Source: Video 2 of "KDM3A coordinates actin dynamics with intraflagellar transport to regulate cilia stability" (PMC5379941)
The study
The authors use human hTERT-RPE1 retinal epithelial cells in which KDM3A was knocked out by CRISPR/Cas9, and mouse embryonic fibroblasts from Kdm3a mutants, to ask whether KDM3A affects primary cilia, the actin cytoskeleton and intraflagellar transport.

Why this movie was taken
It is one of two live recordings of wild-type and KDM3A-null (line 2) RPE1 cells during ciliary growth, in medium without serum; no drug treatment is described for it. Six panels: top row WT1 to WT3, wild type; bottom row Kdm3a-1 to Kdm3a-3, mutant, probably three separate cells or fields. The labels use the mouse-style gene name, so mouse fibroblasts cannot be fully excluded. Single grey channel; the marker is not stated for this movie, but is probably the ciliary membrane marker 5HT6-EGFP used elsewhere in the paper. Live imaging was done on a confocal microscope with a 40x dry lens and analysed as maximum-intensity projections. Frame interval, total duration and scale are not given.

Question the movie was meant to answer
How do individual cilia behave over time in wild-type and KDM3A-mutant cells?

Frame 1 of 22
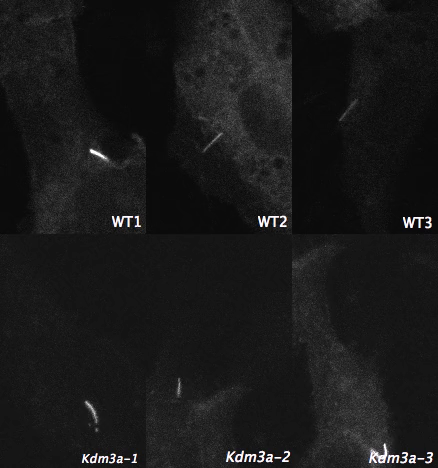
Each cell carries a single primary cilium, a membrane-sheathed microtubule axoneme built on the mother centriole. Serum withdrawal takes cells out of the cycle and lets this antenna assemble. Intraflagellar transport (IFT) trains carry tubulin and other cargo to the tip and return material to the base, so cilium length reflects the balance of delivery and removal. Work in other cells shows that cortical actin usually restrains ciliogenesis and elongation, partly by limiting vesicle supply and IFT recruitment. KDM3A could act on that balance through actin genes or actin itself, and the movie tests whether its loss changes how individual cilia hold their length and shape.

Cilia have already formed in all six panels. The label, probably the membrane reporter 5HT6-EGFP, is concentrated in the cilium over a weak cell-body signal, which fits selective retention of the receptor behind the ciliary gate. The three wild-type cilia are nearly straight rods. Among the mutants, Kdm3a-1 has a curved cilium with small separate puncta beyond one end, possibly shed or vesicular membrane; Kdm3a-2 has a short, straight one; Kdm3a-3 has a sharply bent one, partly hidden by the label. Mutant cilia thus look more variable, but one time point and projected tilt cannot separate length from orientation.

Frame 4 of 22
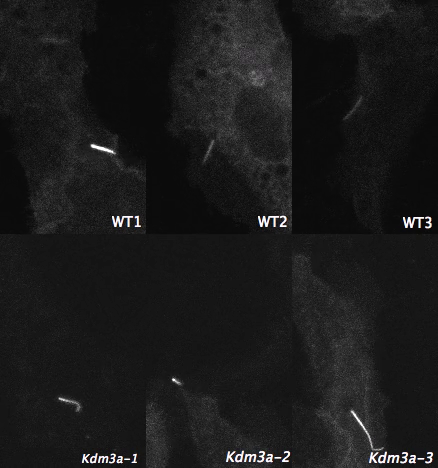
The cilia are being reoriented and bent while their cells move beneath them. Primary cilia lack the machinery for regular beating, so the forces probably come from cytoskeletal pulling at the basal body, cell migration or drag from the medium. Cell margins remodel noticeably between frames, as in WT2 and Kdm3a-3. WT1 and WT2 swing as nearly straight rods, but WT3 briefly hooks at one end and then relaxes into a gentle curve, so bending is not unique to mutants.

Kdm3a-1 swings and keeps a hook at one end, while a faint punctum stays behind as the cilium moves off, supporting membrane already detached from it. Kdm3a-3, now clear of its label, is the longest of the six and ends in a hook, possibly where the distal axoneme has fewer microtubules and is more flexible. Kdm3a-2 curls, then appears as a short, bright stub; tilt toward the optical axis or folding could explain this as well as disassembly. WT1 looks slightly longer, but its rotation leaves growth unproven.

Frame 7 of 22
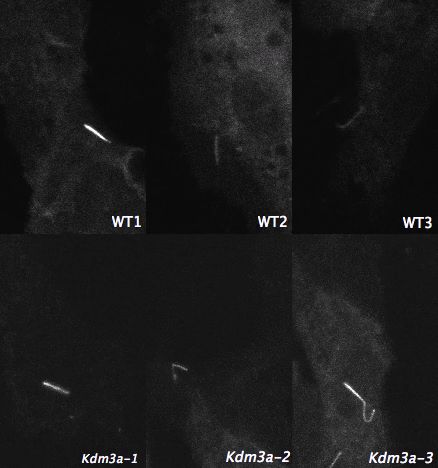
The cilia are bending along part of their length rather than pivoting only as rigid rods. Kdm3a-3 shows this best: its proximal-looking shaft stays straight and bright, while the thinner distal part extends, becomes wavy and then folds into a U. This supports the suggested flexible tip, where fewer microtubules or membrane extending beyond the axoneme could lower stiffness. The polarity is inferred, since no basal body marker is visible.

Kdm3a-2 opens from a stub into a sharply bent cilium, so tilt or folding now explains the stub better than disassembly. Kdm3a-1 loses its hook, turns wavy and straightens again, so its bends are reversible; puncta remain separate from it. WT3 likewise straightens and then re-hooks, while WT2 mostly rotates.

WT1 and Kdm3a-3 span greater lengths than before, consistent with net IFT-supported growth, but changing tilt could contribute. WT1 also swings as the nearby cell margin retracts, so membrane movement may be pulling on it.

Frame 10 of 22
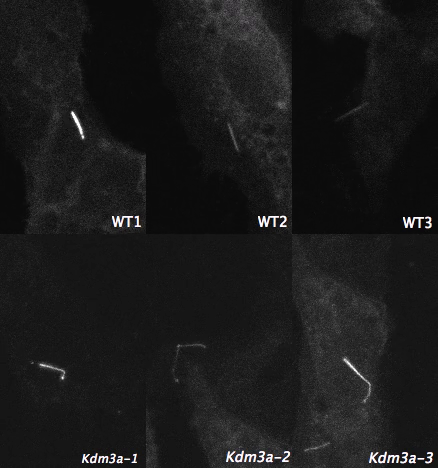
The mutant cilia keep bending at localized sites, while the wild-type cilia end the interval as nearly straight rods. WT3 loses its hook, and WT1 and WT2 rotate at almost constant projected length as their cell margins shift, which weakens the earlier suggestion that WT1 is growing.

Kdm3a-2 changes most: its span roughly doubles in successive steps, and both arms lengthen around a persistent sharp kink. Tip growth should lengthen only the distal arm, so unfolding or levelling into the imaging plane probably contributes. Such a stable kink could mark a local weakness in the axoneme, although two touching cilia are not excluded.

Kdm3a-3's distal U opens into a single bend while its shaft stays straight, again suggesting a more flexible tip, without clear net growth. Kdm3a-1 buckles and re-hooks at the same end, now with a bright terminal spot, perhaps accumulated membrane or overlap. A neighbouring cilium in Kdm3a-3 swings but stays nearly straight, so visible bending is not universal in the mutant.

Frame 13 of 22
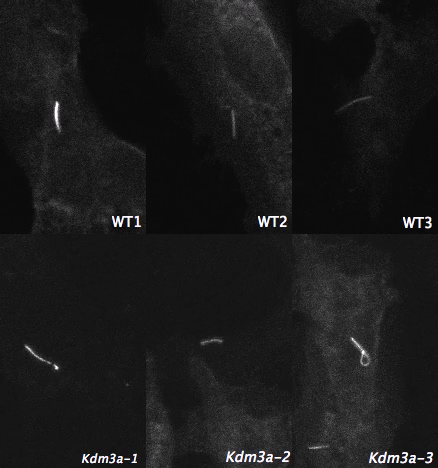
The mutant cilia now show sudden changes in their distal parts, while the wild-type cilia swing with little change in span and bend only into shallow arcs (WT1, WT3).

Kdm3a-2 loses one whole arm from view within a single frame step, while the other initially keeps its length and then appears somewhat shorter. The remaining arm brightens as this happens, holding about a third more label than both arms together did just before. The missing membrane has therefore probably been drawn back into that arm or folded along it, rather than shed at the kink; no free fragment is visible either. A change of tilt remains possible, because projection does not preserve brightness exactly.

Kdm3a-3 first tightens its distal bend into a hook, then curls it into what looks like a closed loop. Part of the formerly straight shaft seems to enter the loop, so apparent shortening need not mean disassembly. Such tight curvature probably requires a sparse axoneme or mostly membrane.

Kdm3a-1 unhooks and reaches its longest span so far, about 40% more than at frame 7, but keeps its bright tip, now joined by a thin and fading neck. That favours a membrane bulge, perhaps cargo-filled, over simple overlap, but it has not moved away.

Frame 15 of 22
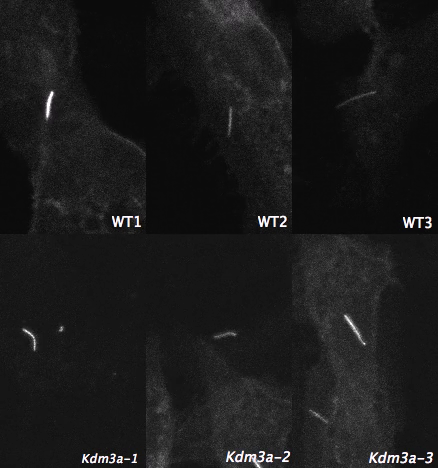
Kdm3a-1 sheds the tip of its cilium. The bright bulge, previously held by a thin neck, first lies separate from a much shorter straight shaft, then farther away and fainter, while the remaining shaft bends. The bulge takes a little over a quarter of the label, and the shaft drops back to about its length in frame 1, so the recent extension is what has been lost. In RPE1 cells lacking the BBSome, actin polymerizing inside the cilium drives similar shedding, called ectocytosis, and shortens cilia (PMC11724091). A similar process is plausible here, but neither actin nor IFT is visible.

Kdm3a-3's loop collapses to a short hook, then to a straight rod. The rod is shorter than shaft plus loop, yet it holds at least as much label as the looped cilium did. Close folding or retraction of the loop into the rod therefore explains the shortening better than shedding, although the bright shaft saturates the image; no free fragment is seen.

Kdm3a-2's missing arm does not return, making brief tilt less likely.

The wild-type cilia show no shedding. WT1 and WT2 largely keep their lengths, while WT3 gains about 15% in span, by growth or by levelling into the imaging plane.

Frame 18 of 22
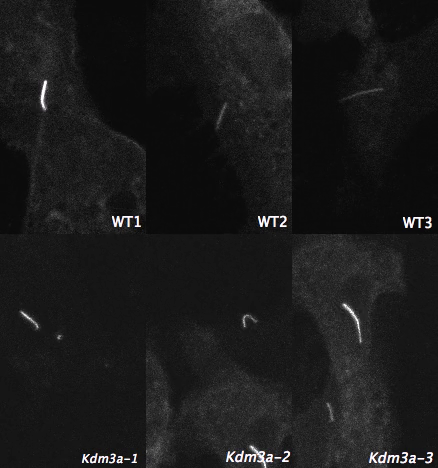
The shortened mutant cilia stay flexible, but they have not clearly regrown. Kdm3a-1's shaft straightens without recovering its lost span. The shed punctum stays separate, yet comes back closer to the shaft instead of drifting steadily away, so it may be held at the cell surface or by a membrane thread too thin to see.

Kdm3a-2's remaining arm curls at one end, relaxes into an arc, then folds into an inverted U at roughly its previous contour length. Flexibility therefore extends beyond the original kink, and a small change in span alone cannot show disassembly here.

Kdm3a-3 bends and lengthens progressively, its thinner end trailing from a brighter shaft. Unfolding of part of the former loop, levelling into the imaging plane or IFT-supported regrowth could each explain this, making wholesale loss of the loop less certain. Its neighbour also bends slightly.

WT1 develops a shallow bend, WT2 rotates and WT3 keeps a gentle arc, all without visible shedding.

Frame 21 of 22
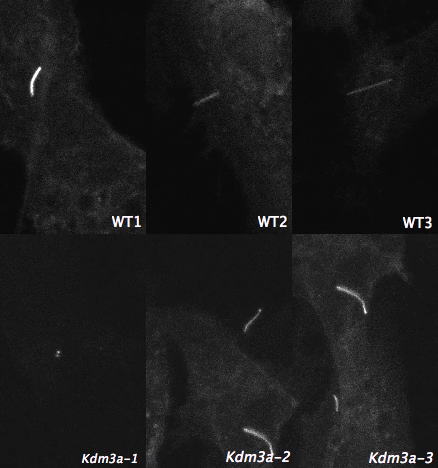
Kdm3a-1 now loses what remained of its cilium. The shaft is replaced within one frame step by two small puncta near its former ends, which are gone by the next, and it does not return. Breakup into vesicles or whole-cilium shedding would be this abrupt; IFT-dependent resorption would probably shorten it gradually. Detachment and drift out of the imaged volume, or fast motion during the z-scan, could also explain it. The earlier shed membrane persists, now resolving as two close spots, so a thread to the shaft no longer explains its retention; attachment to the cell surface is likelier.

Kdm3a-3 shortens abruptly, then recovers most of its contour around a bent tip. This speed favours folding or tilt over the regrowth suggested earlier. Kdm3a-2 unfolds into a nearly straight rod, confirming reversible bending, and gains a bright tip that may be a small bulge.

WT1 bends, WT2 rotates and WT3 straightens, with all three cilia retained.

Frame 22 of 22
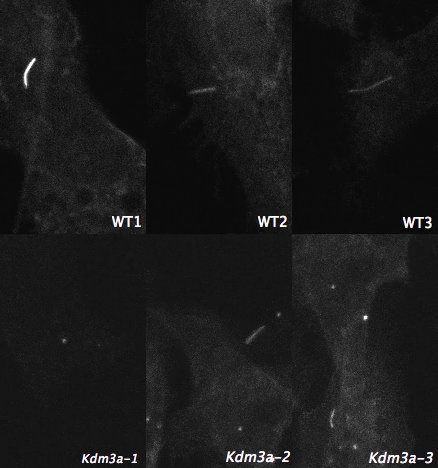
Another mutant cilium abruptly loses its shaft, while a second sheds its tip. In Kdm3a-3, the long bent cilium is replaced within one frame step by two puncta near its former ends, the distal one much brighter. The bright cilium low in Kdm3a-2 is this same cilium, because the two panels overlap in one field, so its disappearance there is not a separate loss. Only about a quarter of the label remains in the puncta. This repeats the Kdm3a-1 pattern, making chance drift or fast motion less likely. Membrane breakup, with remnants at tip and base, is a plausible guess; a middle section lying outside the imaged depth could look the same, and no later frame can decide.

Kdm3a-2's bright tip now lies beyond a gap from a shorter rod, supporting the suspected bulge and a scission resembling ectocytosis. Kdm3a-3's neighbour persists and bends, so loss is not universal.

WT1 stays bent, WT2 rotates and WT3 flexes, all near their previous lengths. The movie thus suggests less stable mutant cilia, but from few cells, and cannot separate actin from IFT causes.

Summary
A primary cilium is a membrane-sheathed axoneme whose length reflects the balance between IFT-supported assembly and loss by disassembly or shedding. The reporter, probably 5HT6-EGFP, shows ciliary membrane rather than axoneme, actin or IFT. The panels are enlargements from two fields shown whole in the paper's Video 1, labelled parental RPE1 and Kdm3a Cr22.2. Its clock gives 11 min per frame and 231 min in all, so mouse fibroblasts are excluded.

All three wild-type cilia swing, probably moved by their cells, bend reversibly and persist through frame 22. WT1 spans more by frame 7, then plateaus. WT3 lengthens steadily, spanning about 1.6 times its first length by frame 22, probably by net growth, though tilt may contribute.

Mutant cilia also extend but fold, loop and lose material suddenly. Kdm3a-1 extends until frame 13, sheds a bulged tip at frame 14 and loses its shaft at frame 19. One arm of Kdm3a-2 disappears at frame 11 without loss of label, so it probably retracted or folded; a tip apparently separates at frame 22. Kdm3a-3 forms a wavy distal part (frame 6) and a loop (frame 13), then leaves only puncta at frame 22.

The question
Partly answered. Individual wild-type cilia hold or gain length smoothly and keep their shafts. Mutant cilia change length abruptly, bend more sharply and can lose tips or disappear. Frames 1, 7, 13, 18 and 22 show wild-type continuity; frames 13 to 14, 18 to 19 and 21 to 22 show mutant tip and shaft loss. Video 1's labels count 5 of 5 stable wild-type cilia and 4 of 10 stable mutant cilia. Bending itself is not mutant-specific, since WT3 hooks at frame 7, and the small neighbour in Kdm3a-3 survives. Three main cilia and a single field per genotype, one mutant line, no rescue and projected images prevent a general or causal conclusion. Neither actin nor IFT is visible, so the mechanism remains open.

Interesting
1. Kdm3a-1 and Kdm3a-3 vanish within an 11-min step, leaving puncta near their former ends. In Video 1, another mutant cilium outside these panels vanishes in the same step as Kdm3a-1, leaving bright spots and a thin beaded thread. This could mean membrane breakup or whole-cilium shedding, which predominates in kidney cells losing cilia after serum addition (PMC6699714); confidence is moderate for real loss, low for mechanism. WT1 is among the brightest yet persists, so brightness alone does not explain it, but light damage remains possible. Test with fast, low-light volumes, axoneme and basal-body markers, and rescue.

2. Kdm3a-3 keeps a straight, bright shaft while its thinner distal part waves and loops. The loop then shortens without clear loss of label, as does Kdm3a-2's arm, so ciliary membrane can perhaps be drawn back rather than shed. The distal axoneme may have fewer microtubules or be mostly membrane; confidence is moderate for a stiffness difference, low for its cause. Test with a live tubulin label and correlative electron tomography.

3. Kdm3a-1's tip bulges and necks before separating with just over a quarter of the label, and its shed membrane lingers nearby through frame 22, perhaps stuck to the cell. Confidence is high for separation, low for actin-driven ectocytosis. Test by imaging ciliary actin and IFT, and by blocking actin specifically in cilia.

